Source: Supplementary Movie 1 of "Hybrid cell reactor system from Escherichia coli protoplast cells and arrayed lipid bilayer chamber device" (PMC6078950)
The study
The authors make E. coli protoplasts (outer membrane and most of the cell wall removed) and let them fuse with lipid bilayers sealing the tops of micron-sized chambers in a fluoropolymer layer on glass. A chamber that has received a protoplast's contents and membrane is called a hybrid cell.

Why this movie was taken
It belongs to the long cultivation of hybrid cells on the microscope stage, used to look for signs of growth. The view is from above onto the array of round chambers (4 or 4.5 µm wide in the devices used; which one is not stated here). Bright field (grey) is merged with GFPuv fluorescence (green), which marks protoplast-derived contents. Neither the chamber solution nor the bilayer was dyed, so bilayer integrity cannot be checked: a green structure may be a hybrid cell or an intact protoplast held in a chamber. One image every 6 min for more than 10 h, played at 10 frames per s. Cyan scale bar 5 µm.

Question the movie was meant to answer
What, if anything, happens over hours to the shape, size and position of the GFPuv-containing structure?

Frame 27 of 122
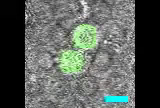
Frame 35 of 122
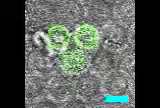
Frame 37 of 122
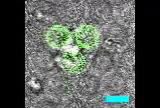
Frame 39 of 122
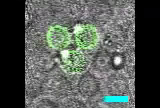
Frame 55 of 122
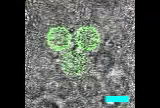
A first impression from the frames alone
Third chamber fills abruptly while both earlier compartments dim. Frames show: two bright bodies at frame 32 and three at frame 35, when the first two look clearly dimmer and more textured. The third site has no clear outline beforehand, unlike the second. The notes estimate that the first two lost about as much GFPuv signal as the third gained. Inference: one brief opening probably reached all three compartments, so contents were shared and not newly made, and the first two were probably still connected or reopened together. Lack of a visible preceding bulge suggests a second route, such as failure of bilayer over the partition where the three chambers meet.

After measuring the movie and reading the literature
Contents of two wells spread into a third
In one filmed case, within a single six-minute interval, a third tiny well beside two wells holding green bacterial contents lit up while both earlier wells dimmed by roughly a third, as expected if one fixed pool of protein was re-shared among three wells.

What cannot be tested comes first: the movie is a merged, compressed display with no membrane dye, so the opening, its duration and its route are not visible. What is seen is one event in one of two movies.

Two neighbouring wells already held GFPuv when a third, touching both, filled between frames 34 and 35, one 6-min interval about 2.9 h in. Both older wells dimmed in that same interval. Such a joint drop occurs in 1 of 101 consecutive image pairs. Core green went from 65 to 38, 62 to 39 and 0.5 to 42. The displayed total stayed within 0.92-1.06 of its earlier value in all 15 combinations of mask and green measure, and none of ten other wells turned green. Background grey and focus did not jump.

This is what sharing a fixed pool predicts: two wells becoming three should each keep about two thirds, and 0.58-0.78 was kept, depending on well and mask. A rough overlay simulation gives the same two- and three-well levels, while an added, unshared protoplast gives no dimming. The earlier filling of the second well seemed to add about 70% to the total, which goes against conservation; the source was then near saturation (median 249 of 255), so I treat that step as uninformative.

Several measurements limit the reading. Whole-site sums afterwards are unequal (20, 27, 25). By frames 71-80 the original and third cores had diverged (35 and 48) and the total was about 14% above its pre-step level. The third's fluctuations did not track the others, though noise dominates, and it faded first, half-level at frame 89 versus 92 and 92. So contents were probably shared at the event, but a lasting three-well compartment is not supported.

The claimed route is undecided. The second well showed an outline and faint green before filling and the third did not, but a lobe dropping in within 6 min would look the same as bilayer failure over the partition. 'Brief' is untested.

Movie 2 shows a bulging, fading body and 0 of 6 neighbours filled. The paper describes the movies only as expansion and protrusion; none of its five figures nor the supplement text shows this event. The nearest opened paper reports B. subtilis L-form material spilling sequentially into adjacent channels; GFP exchange between joined Listeria L-forms is also known. What remains is one measured case of a known kind, useful mainly as a caution that adjacent wells in this undyed experiment were not always independent.

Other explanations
(1) New protoplast in the third well (about 5%). For: abrupt; white debris beside the third well in frame 35. Against: both older wells dim at once, total kept in 15 of 15 settings, similar level in all three, debris not green; similar debris passed within about 15 px of that site at frames 3, 7, 9, 17 and 31 without filling.
(2) Display rescaling combined with a new arrival (about 5%). For: merged processed display, and near-zero green background would not reveal rescaling. Against: rescaling alone cannot light an empty well, the third is not the brightest object forcing a rescale, faint control-well green does not fall (0.7 to 1.3).
(3) Focus shift (under 5%). No step in rim contrast at frame 35, though that measure is noisy.
(4) Third filled from one well only, with coincident loss in the other (about 5%). Joint dimming occurs in 1 of 101 pairs.
Route: failure of the artificial bilayer over the partition versus a membrane lobe dropping in within 6 min cannot be separated. The second well showed an outline and faint green first, the third did not, and my grey-level bulge measure at the third was no different from empty wells.

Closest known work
PMC7434903 (opened), nearest: Bacillus subtilis L-forms in microfluidic channels; in rare 'accidents' material spilling over from a filled channel sequentially entered adjacent channels. Same: wall-less contents overflow into neighbours one after another. Different: species and open channels; the passages read concern DNA-poor material and repeated division, not conserved sharing. Left as new: a measured, roughly conserved three-way redistribution between E. coli-derived wells, n = 1.
PMC5123018 (opened): Listeria L-forms joined by membrane tubes exchange GFP, shown by bleaching. Same: exchange between joined compartments. Different: tubes in liquid, not wells.
PMC4244569 (opened): E. coli L-forms proliferate by blebbing and tubulation; no wells.
PMC5951844 (search listing only): vesicle networks fused with optical tweezers.
PMC4458879 (search listing only): earlier bilayer chamber array.

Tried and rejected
First masks overlapped and counted original signal as third; replaced by nearest-centre masks. Mask and colour-measure choice: conclusion unchanged in 15 of 15 settings. Bulge search by grey-level change at the third: no different from empty wells, so neither route is favoured. Debris as trigger: not claimed. Shared fluctuations as a test of continuity in frames 37-80: no positive correlation with the third, noise-limited. Late fade as proof of connection: third leads by 2-3 frames. The simulation mostly overshoots the single-well level (68-110 versus 73 observed) and so tests sharing only loosely. The frame 26-27 step shows total rising about 70%, which taken alone contradicts conservation; I attribute it to saturation (original median green 249 of 255) but cannot prove it.

